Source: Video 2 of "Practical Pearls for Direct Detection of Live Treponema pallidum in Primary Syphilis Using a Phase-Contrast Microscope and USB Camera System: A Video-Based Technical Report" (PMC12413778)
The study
The authors describe a low-cost phase-contrast microscope with a USB camera and monitor for looking at Treponema pallidum, the spirochete bacterium that causes syphilis, in material taken directly from patients' chancres.

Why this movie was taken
It is a visual atlas of wild-type T. pallidum from patient lesions, not a cultured laboratory strain. The chancre is cleaned and rubbed with a swab, the swab is dipped in saline, and the material is smeared on a slide, covered and sealed. Imaging uses a 100× oil immersion phase-contrast objective. There is no stain or fluorescent marker: contrast is optical, and colour or grayscale is only a camera setting. Single-view clips are joined, with printed labels giving time since collection: the first frame is at two hours (colour, scale bar 10 µm), the last at six hours (grayscale). Frame interval and playback speed are not stated. The paper does not identify the other cells and particles in view.

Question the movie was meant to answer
What do the shape and movement of T. pallidum look like at different times after specimen collection?

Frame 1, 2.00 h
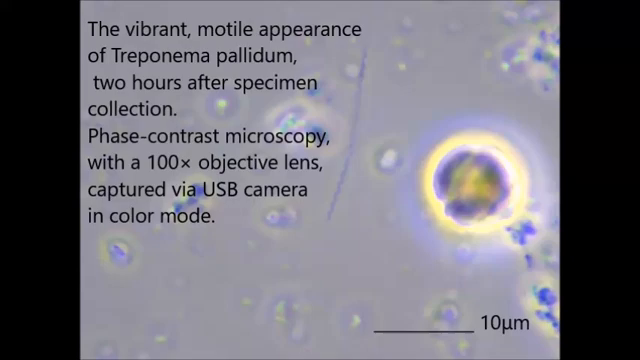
A living *Treponema pallidum* lies free in fluid from a syphilitic chancre, a slender filament gently bowed along its length and roughly 17 µm long by the scale bar, toward the upper end of the usual range. Fine, regular undulations are just discernible along it, consistent with the spirochete's wave-shaped body.

From other work, its flagella are anchored near both poles and lie in the periplasm, between the peptidoglycan-bounded cell cylinder and the outer membrane. Ion-driven motors turn them against the cell body, sending waves along it that bend and rotate the cell and help it move through viscous tissue. The bacterium has few biosynthetic pathways, tolerates oxygen poorly and relies on host nutrients, so saline under a sealed coverslip is a poor substitute for tissue. The movie asks how well shape and movement persist there over several hours.

At two hours the filament looks intact and extended, without obvious beading or fragmentation. The label calls it motile, but one still cannot show movement. The rounded, lumpy cell nearby, about 7–8 µm across, is probably a host cell, perhaps a leukocyte. The small clumps and granules could be debris or other bacteria; phase contrast alone cannot identify them.

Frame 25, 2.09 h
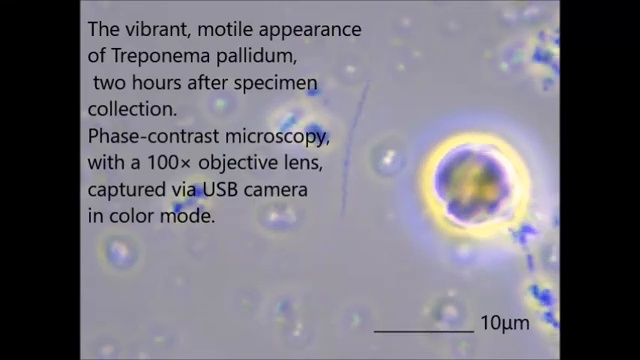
The spirochete is actively bending and sliding along its axis. Its gentle bow reverses from convex toward the rounded cell to convex away from it, and the pole nearer the scale bar swings about 1–1.5 µm toward that cell in small, same-direction steps. Meanwhile both poles shift about 1.5–2 µm toward the scale bar while neighbouring particles stay almost in place, so bulk flow is unlikely. Thermal motion could contribute, but a progressive reversal with both ends moving the same way fits periplasmic flagella rotating against the cell cylinder, changing its curvature and pushing the cell lengthwise. Thin saline should give its waves little to push against; from other work, spirochetes swim faster in more viscous media (PMC7225975).

The filament looks shorter at the end, about 13–14 µm, but surrounding particles change focus in the same step, so part of it has probably left the focal plane rather than contracted. The rounded cell shows no convincing change beyond this. With the frame interval unstated, no bending or swimming rate can be given.

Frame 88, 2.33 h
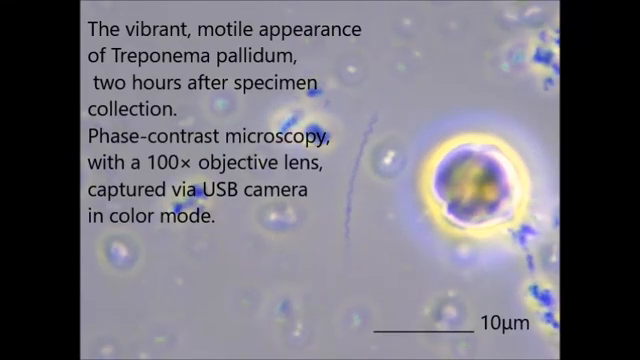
The spirochete is now bending back and forth while travelling lengthwise. Its bow switches from convex away from the rounded cell to convex toward it, then switches back, while neighbouring particles hold their positions. The pole nearer the scale bar first reappears, restoring a visible length of about 17–18 µm, which supports focus loss rather than contraction as the cause of the earlier shortening.

That pole then moves on several micrometres beyond its earlier place, and the opposite pole follows steadily in the same direction by about 4 µm, until the leading end fades, probably by tilting out of focus. Because both ends advance, the whole cell has moved; tilt alone would not do this. Lengthwise diffusion could contribute, but it should wander both ways, so the persistent direction favours swimming. Other work gives about 2 µm/s for this species in liquid (PMC7225975); no speed can be taken here without the frame interval.

The repeated bow reversals favour periplasmic flagella driving body waves, perhaps with rotation of a curved cell. The fine undulations are sharper and persist through each bend, so the wave-shaped body stays intact while flexing; their travel direction cannot be resolved.

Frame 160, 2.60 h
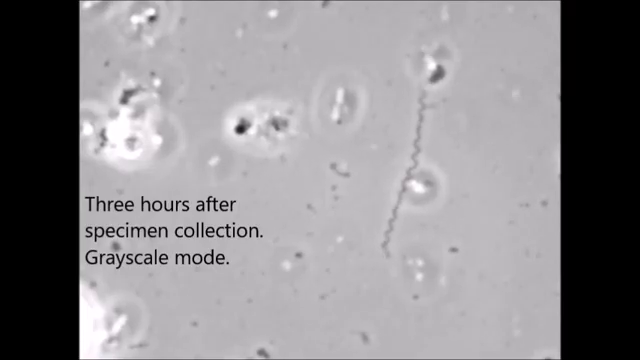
At the printed three hours, a *T. pallidum* cell still keeps its wave-shaped body and still flexes. This is a new field and probably another cell, so differences from two hours are not ageing. Just before the change of clip, the first spirochete straightened and its faded end reappeared, again favouring tilt out of focus.

The new cell's regular waves run along almost its whole length; their greater clarity probably reflects focus and contrast. It enters the clip slightly bent at the bright particle beside its mid-body, then straightens as the part above that particle shifts by about half a micrometre and the upper tip meets the dark particle there. Late on, the upper portion starts to swing back and the bend returns. The lower pole moves less than a micrometre and the particles stay put, so flow is unlikely. Such back-and-forth flexing fits flagellar rotation beneath the outer membrane, though thermal flexing remains possible. The mid-body may be adhering to its particle, which would explain bending without travel, but overlap alone cannot show attachment. Individual wave crests cannot be tracked reliably.

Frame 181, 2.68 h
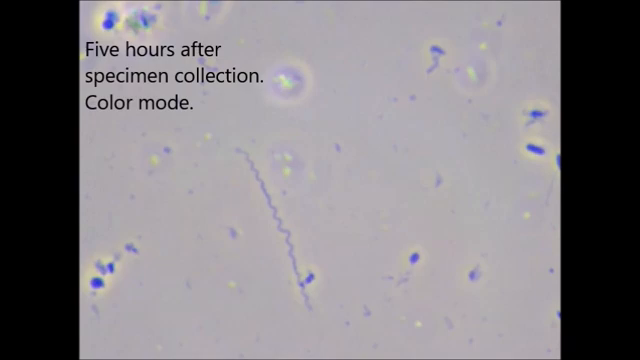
At the printed five hours, a *T. pallidum* cell still holds a continuous, wave-shaped body, with no obvious beading, swelling or breakage. The waves run along nearly the whole filament and its visible span resembles that of the three-hour cell if magnification is unchanged, so the cell cylinder and its periplasmic flagella have probably stayed in their normal arrangement. Shape alone does not prove viability. This is again a new field and probably a different cell, so it shows what can persist, not how one bacterium aged.

Before the switch, the three-hour cell kept its slight bend beside the bright particle, with no further clear swing. The five-hour cell also shows no resolvable bending or travel: one tip stays hooked, and near the other the body stays across a dark particle. It could be paused, attached there or losing motor power, but this short sequence, with its frame interval unstated, cannot distinguish these or establish lost motility.

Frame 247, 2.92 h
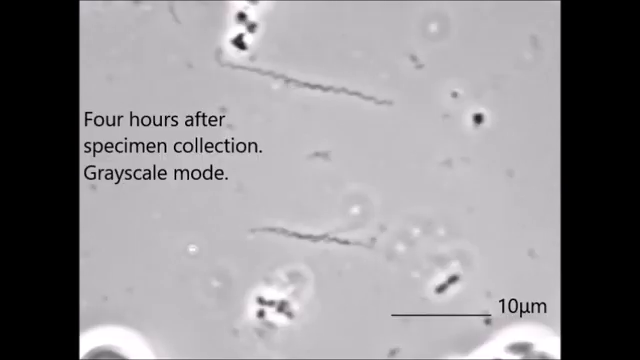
At the printed five hours, a *T. pallidum* cell can still flex. Its shallow bow straightens in a sequence that starts beside the hooked tip and passes down the body toward the dark particle. The flank shifts sideways by about 1 µm while the tip itself and the crossing at the particle stay where they were, so the hook, which had pointed off to one side, comes to lie nearly along the cell axis. An enlarged wave in the middle smooths out as the change passes, and the short free end beyond the particle swings by roughly half a micrometre. Neighbouring particles stay put. This revises my earlier remark that the cell showed no resolvable bending. The body remains across the particle without net travel, so it may be tethered there. An orderly change travelling along the body fits flagellar torque bending or rolling the cell, though thermal relaxation of a held filament is possible. Its waves stay continuous.

The movie then steps back to four hours, in a new field with two spirochetes, so clip order is not an ageing series. The longer one, about 18 µm, keeps fine waves and curls at one end beside a clump of dark bodies. The other spans about 13 µm and shows a faint side strand, probably a second cell crossing it, since treponemes divide transversely rather than branch. One frame cannot show whether either moves.

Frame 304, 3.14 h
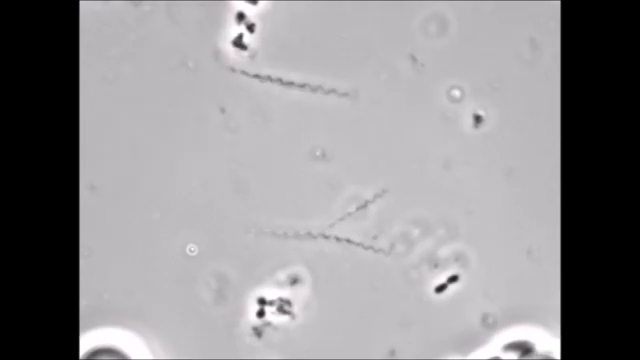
At the printed four hours, *T. pallidum* cells are still flexing and changing position. The side strand beside the lower spirochete swings away until the two form a wide Y, with much of the opening in one quick step, while nearby particles stay put, so flow is unlikely. The strand now shows its own waves and a slight gap at the junction, supporting a second cell, probably lying across or partly alongside the first, rather than a branch. Periplasmic flagella probably help lever the cells apart, though thermal swinging could contribute.

The upper cell's far tip draws back about 4 µm toward the clump, spread over the whole interval, and its visible span falls from about 18 to 14 µm. Midway a short free tip juts from its side about a third of the way along, and the body beyond becomes thicker, with a step where the thick part ends. Two overlapping bodies would look like this: either a second cell sliding along the first, or one cell folded back on itself. Tilt could add to the shortening; true contraction is unlikely. A focus shift early on sharpens the waves, so their clarity is not a change in cell shape.

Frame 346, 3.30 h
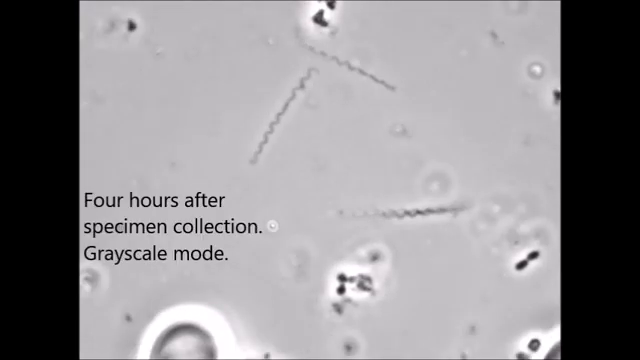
The *T. pallidum* cells are separating and realigning, and the upper filament now looks like more than one bacterium. Before a cut, the lower pair's side strand swings back and shortens by about 2 µm, while a small spur and then a loop appear across the junction. That fits a second cell sliding over the first with its end curling out on the other side, though tilt could contribute.

After the cut the same particles show this is the same field, reframed. A separate, wavy cell about 12 µm long lies beside the upper one, where none was visible before. Since the upper filament repeatedly looked doubled, this cell probably peeled away from it, making my earlier fold-back idea less likely; it could instead be the missing side strand. The lower filament is now a single, darker line, so its partner may lie alongside.

Periplasmic flagella could drive this rearrangement, but the skipped time and clip order are unknown, and diffusion could contribute.

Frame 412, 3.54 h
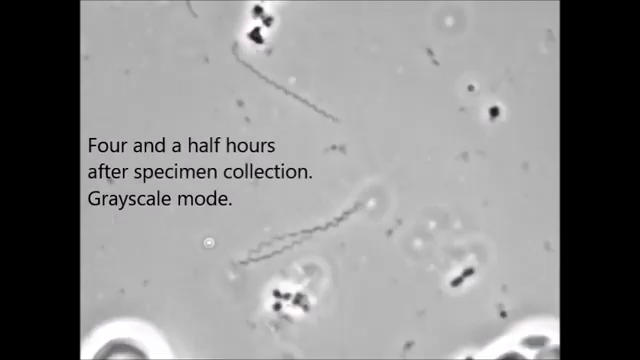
The lower *T. pallidum* cells are sliding and twisting along each other, which supports my suggestion that the dark single line hid a partner. During the four-hour clip a chain of small loops opens, closes and reopens along it, as expected where two wavy bodies overlap and shift in and out of step. The separate cell near the upper filament is flexing too: its slight bow straightens, then reverses, mostly in one quick step, moving its middle by about 1 µm while nearby particles hold still. That fits flagellar bending, though thermal flexing may help.

After a cut, the same clump, paired rods and rounded cell identify the same field, soon labelled four and a half hours. There the pair lies obliquely; its strands part toward the clump while remaining together at the other end. Their combined span then drops from about 19 to 15 µm, through greater overlap, tilt out of focus, or both.

The separate upper cell has gone; it may have swum away, left focus or rejoined its neighbour. The remaining filament keeps a hooked end by the upper clump while its far tip has shifted about 2 µm, consistent with, but not proof of, tethering. Waves persist on all cells, so body architecture survives here.

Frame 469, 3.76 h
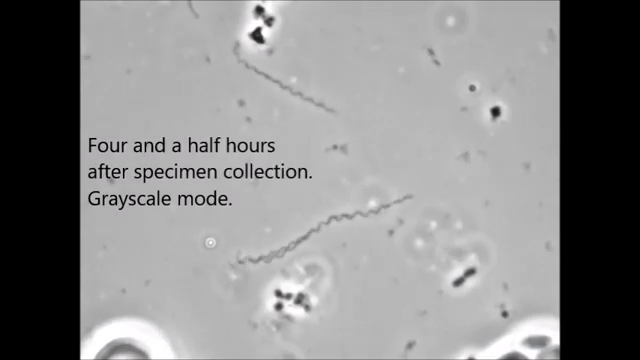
The two lower *T. pallidum* cells are closing up along their length and then bending as one. Their parted strands draw together progressively near the clump until only small loops remain, where the two wave trains lie out of step; along the middle they nest into a single darker line. Interlocking wave shapes, surface adhesion or flow coupling between the cells could hold them together, and the movie cannot separate these.

At the other end, a thin single strand emerges past the bright particle in a quick step, restoring the span from about 15 to 20 µm. A faint blur precedes it and the end by the clump barely moves, so tilt back into focus is likely. This makes tilt, rather than greater overlap, the better explanation for the earlier shortening.

The pair then develops a deepening S-shaped bend while neighbouring particles hold their relative positions. That fits periplasmic flagella still bending the cells, although thermal flexing may contribute. The upper cell's free tip swings about 1 µm while its hooked end stays by the clump, again consistent with tethering.

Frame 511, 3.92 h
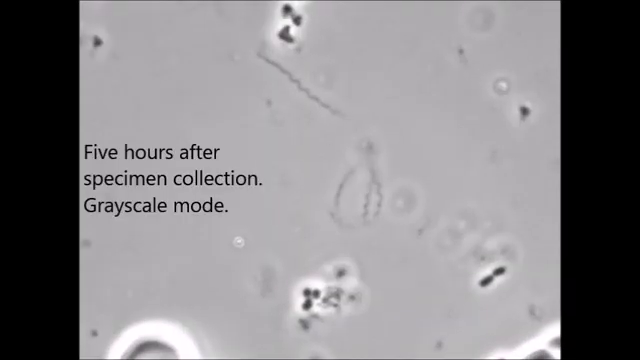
The paired *T. pallidum* cells keep flexing as one, and by the printed five hours their bundle has been reorganised. During the four-and-a-half-hour clip their strands part briefly near the clump, then close again, while the S-bend flattens until the pair is almost straight. A slight bend then returns. Neighbouring particles stay put, so flagella-driven bending is plausible, though thermal flexing could contribute.

After the cut, the same particles identify the field, so this comparison does span about half an hour. The pair is replaced by three wavy, partly defocused limbs, about 8 µm each, converging on a small particle that previously lay between the upper and lower cells. Two limbs run side by side; the third bows outward and nearly closes a loop. One cell may be bent into a U beside another, or the missing third cell may have rejoined. Motility, drift and adhesion to the particle could all contribute, since the transition is unseen.

The upper cell still ends beside its clump, strengthening the case for tethering there. Waves persist, but one five-hour frame cannot show motility.

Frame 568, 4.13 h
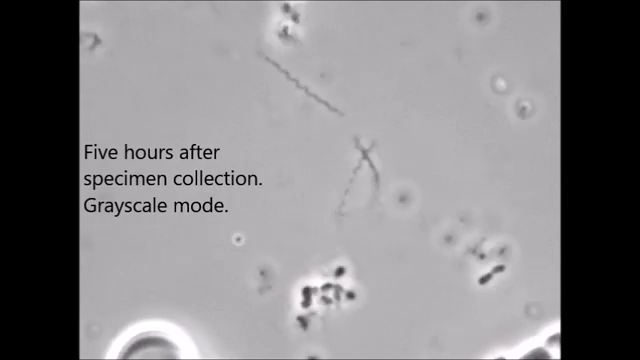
At the printed five hours these *T. pallidum* cells still flex. While focus is steady, the upper cell's free tip swings sideways by roughly 1–2 µm toward its clump side and then returns, while its other end stays beside the clump. This again resembles a tethered rod, bent or pivoted by periplasmic flagella or thermal motion. In the lower group, the outward-bowed limb gradually straightens and draws closer to its neighbours. Its lower end curls into a small loop, which opens again in a quick step while nearby particles are still equally sharp, so both the curling and the uncurling belong to the cell. A faint arc joins this limb to the side-by-side limbs, supporting one cell bent into a U beside another.

The focal plane then shifts, so the lower limbs' later fading cannot be read as movement. At the new depth the limbs' meeting point resolves into an X with two short free arms. I called it a particle; it now looks mostly like wavy bodies crossing, though a particle could still anchor them there. The tangle therefore extends in depth, and its waves persist wherever it is in focus.

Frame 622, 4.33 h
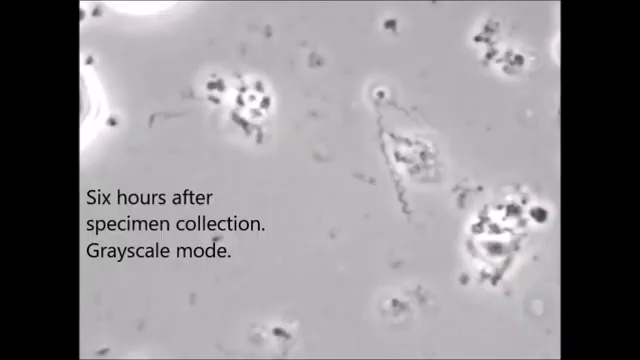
At the printed five hours, the lower *T. pallidum* tangle is a nearly closed loop that still flexes. As focus moves back, a wavy strand appears across its base, joining the limbs; this strengthens the case for one cell bent into a U, with the darker limb probably carrying a second cell alongside. With focus then steady, the paler limb bows outward and, late on, its upper part fades out near the crossing while the base strand, the darker limb and neighbouring particles stay sharp. That limb has probably arched out of the focal plane, so the loop is flexing in depth as well as sideways. Flagellar bending or thermal flexing could do this. The upper cell's free end fades as its hooked end sharpens, so it lies tilted in depth.

The printed six-hour clip is a new field, so it is not an ageing comparison. Wavy filaments meet at a small particle: one, about 12 µm long if magnification is unchanged, runs past a granular body that may be a host cell or debris; the other passes behind or beside it. Adhesion is possible, but contact alone cannot show it. Waves persist at six hours; motility cannot be judged from one frame.

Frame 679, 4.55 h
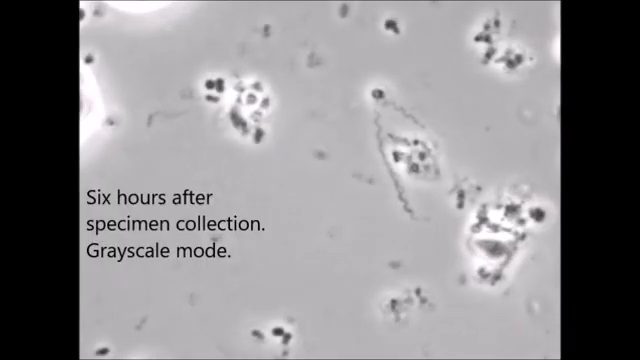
The *T. pallidum* cells at the printed six hours keep their wave-shaped bodies and hardly move. One early focus shift sharpens the whole field, so the changes at that step are optical. Afterwards the free lower half of the long cell eases sideways by only about 0.3 µm relative to every neighbouring landmark, while its upper half, the second filament and the apical particle stay fixed. There is no travel. So small and slow a bend could be thermal, weak flagellar activity or a residual focus creep along a tilted cell. The upper ends may be held by adhesion or near-surface contact, or motors may have lost power; so short a sequence cannot show which, or prove death.

The new focal plane reveals a faint strand about 2 µm long turning sideways from the long cell's lower end, perhaps its thin tip or a second cell alongside, since the lower half looks thicker. The second filament's waves now run clearly to the granular body's far edge. That body resolves into discrete dark granules inside a tapered outline, suggesting a host cell with granules or attached or ingested bacteria, though debris remains possible.

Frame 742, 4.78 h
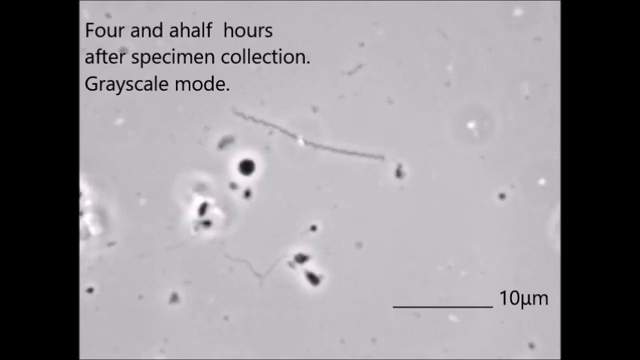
A *Treponema pallidum* cell at the printed four and a half hours keeps regular waves and flexes slightly. It is a new field, and the movie has stepped back from six hours, where the cells stayed still until the cut, so this is no ageing series.

The cell spans about 16 µm, and its half beyond the bright mid-body particle bows gently, then partly straightens by a few tenths of a micrometre. Both poles hold their places relative to neighbouring particles, so there is bending without travel. Weak flagellar motor activity or thermal flexing would both fit. The particle stays at the same point on the body, perhaps adhering and anchoring it, though overlap alone cannot show that. Near the free pole the waves briefly blur and then sharpen; a flattened wave turning edge-on could do this, but so could focus or compression.

The thinner, V-shaped strand beside the dark paired bodies barely changes. It may be an out-of-focus treponeme or a host-derived fibre; without resolved regular waves, I would not count it as a spirochete.

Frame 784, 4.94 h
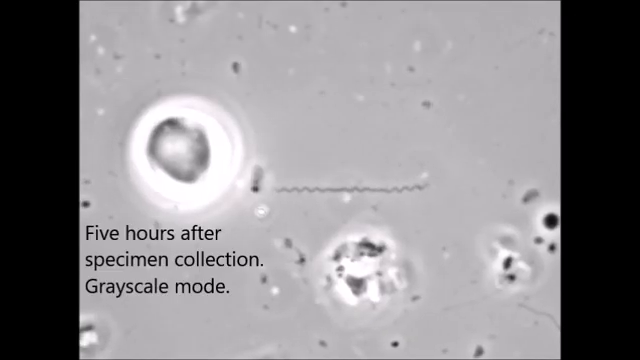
The *T. pallidum* cell at the printed five hours still flexes, and this field shows that a treponeme changed place in the preceding half hour. The dark sphere, its neighbours and the granular cells keep their four-and-a-half-hour arrangement, so this is the same field, shifted. The earlier spirochete's near pole should still be in view, but that spot is now empty. A cell about 15 µm long lies some 26 µm away, where one end would have been visible before. It may be the same bacterium, relocated by swimming or drift, or another; the move itself was not recorded.

During the clip the shallow arch flattens and the far end swings about 1.2 µm toward a bright particle, mostly early, while the opposite pole and the particles stay put. A swing this large confined to the terminal few micrometres fits flagellar bending, though thermal flexing of a free end is possible. The pronounced waves probably face us, since other work describes regions of flat, planar waves on this species (PMC6020297).

The thin strand stays with its landmarks across the half hour, which favours a fibre or an immobile cell over an active treponeme.

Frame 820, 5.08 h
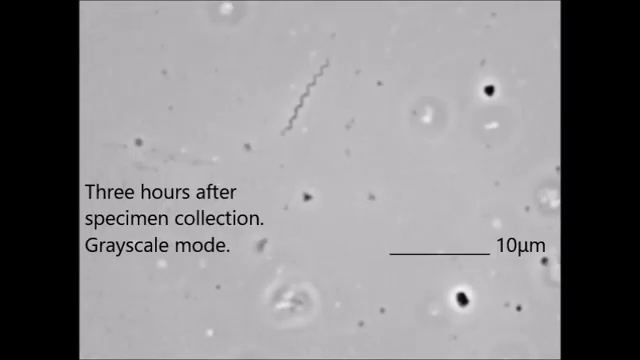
The five-hour *T. pallidum* cell flexes only faintly before the clip ends. Its middle settles into a very shallow bow toward the large granular cell, a few tenths of a micrometre at most. The far tip, which had pointed toward the bright particle, turns to point away from it, shifting by roughly half a micrometre, while the other pole and the neighbouring particles hold their places. A bent end flipping over like this would fit slow rolling about the long axis, but bending of the tip alone, by weak flagellar activity or thermal flexing, could do the same. The cell makes no net progress here, so its possible relocation during the preceding half hour remains unexplained.

The movie then steps back to a printed three hours, in what looks like another field, so again this is not ageing. The spirochete there has a nearly straight axis and crisp, regular waves along almost all of it, yet it spans only about 9 µm, against 15–16 µm for the last two cells. From other work, cell length varies with elongation and division (PMC6020297), so it could be a recent daughter, though part of it may be tilted out of focus. One frame cannot show motility. The faint strands some distance away lack resolved waves and could be fibres or defocused treponemes.

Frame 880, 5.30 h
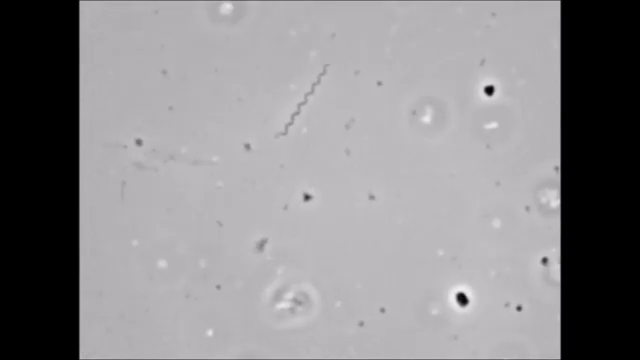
This short *T. pallidum* cell is probably rolling about its long axis as it flexes and edges lengthwise. Its waves flatten into an almost straight, darker line, then reappear; soon afterwards the mid-body bows toward the pale rounded cell, and by the end the axis is nearly straight again. A flat-wave body would change in this way as it turned from face-on to edge-on, and rotating periplasmic flagella would supply the torque. Brief loss of focus or compression could also blur the waves, so the roll is an inference.

The upper tip draws in by about half a micrometre while the lower tip advances by a similar amount and turns slightly sideways. Neighbouring particles hold still, so flow is unlikely, but a step this small could still be diffusion. The span stays near 9 µm through these changes, which favours a truly short cell, though a steady tilt remains possible. The faint strands do not move, as expected of fibres or immobile cells.

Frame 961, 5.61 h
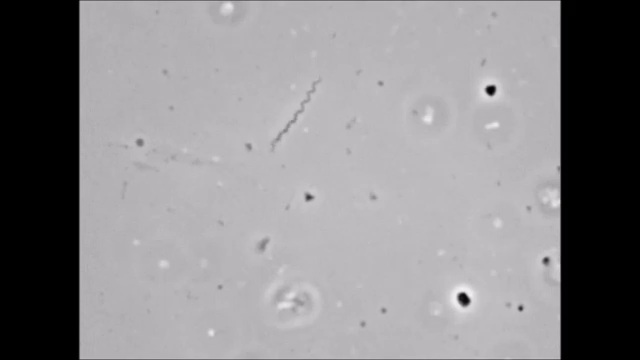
The short *T. pallidum* cell is now travelling lengthwise, probably swimming. Both poles shift about 1.5 µm in the direction of the lower tip, roughly a sixth of the body length, while neighbouring particles keep their arrangement. The advance is spread across most of the interval and continues the earlier half-micrometre edging, so the case for flagella-driven propulsion is stronger; lengthwise diffusion still cannot be excluded without a known frame interval.

The cell flexes as it goes: midway it bows away from the pale rounded cell, opposite to its earlier bow, then straightens. Its lower tip alternates between turning sideways and pointing along the axis, as a bent end would if the cell rolled, although bending of the tip alone could do the same. The waves persist but look flatter toward the leading end; individual crests cannot be followed. The span stays near 9 µm as the cell moves and flexes, again favouring a truly short cell. The faint strands remain immobile.

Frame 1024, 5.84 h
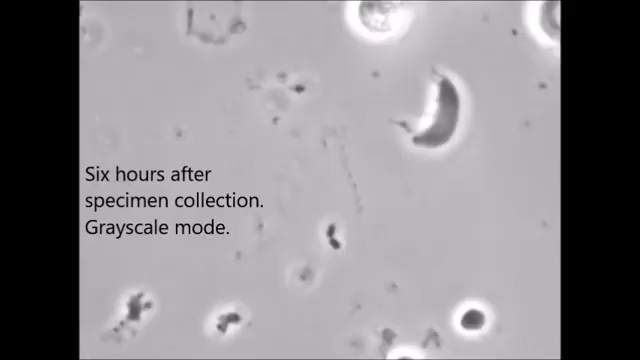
At the printed four hours a *T. pallidum* cell keeps tall, regular waves along nearly its whole body but barely moves. This is a new field, stepping past the swimming short cell (three hours), so it is not an ageing series. The cell shifts a few tenths of a micrometre sideways and away from the dark clump near its lower pole, while that clump and the granular host-like cells hold still. Waves near that pole, at first flatter, become clearer. Slow rolling by periplasmic flagella would fit, but so would thermal motion or a slight change in focus. It spans about 9 µm if magnification is unchanged, so a short span is not peculiar to the three-hour cell.

The printed six-hour field is new too. A faint filament of similar span looks beaded, with weak waves. It could be a defocused treponeme or one losing its wave form; one frame cannot separate these or show motility. The large crescent nearby is probably a deformed host cell, perhaps an erythrocyte.

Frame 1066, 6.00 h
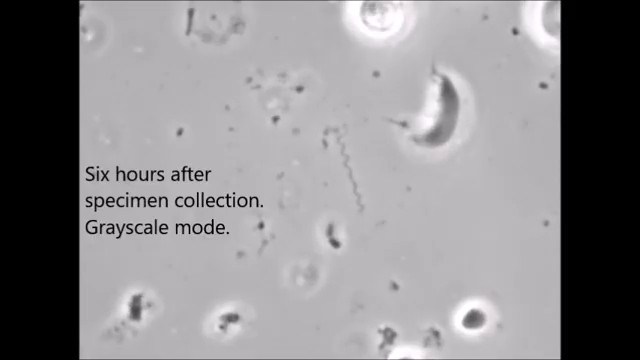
The *T. pallidum* cell at the printed six hours is a well-formed spirochete, with regular waves along its whole straight portion, but it shows no resolvable bending or travel. Its waves emerge in one early step as small particles across the field sharpen too, so the beaded, weakly waved look I noted was defocus, not loss of wave form. The cell cylinder and its periplasmic flagella have therefore probably kept their normal arrangement, though shape outlasting movement would not prove the cell alive.

With focus then steady, both ends of the straight portion stay put. Its upper end meets a small arc of granules, which could be a hooked tip, a second cell or debris; adhesion there could hold the cell, but would not by itself explain the lack of flexing along the free portion. Paused or exhausted flagellar motors, or contact with the glass, remain possible. Like the other six-hour cells, this one shows preserved architecture without demonstrable motility, but two short clips cannot establish a decline with time.

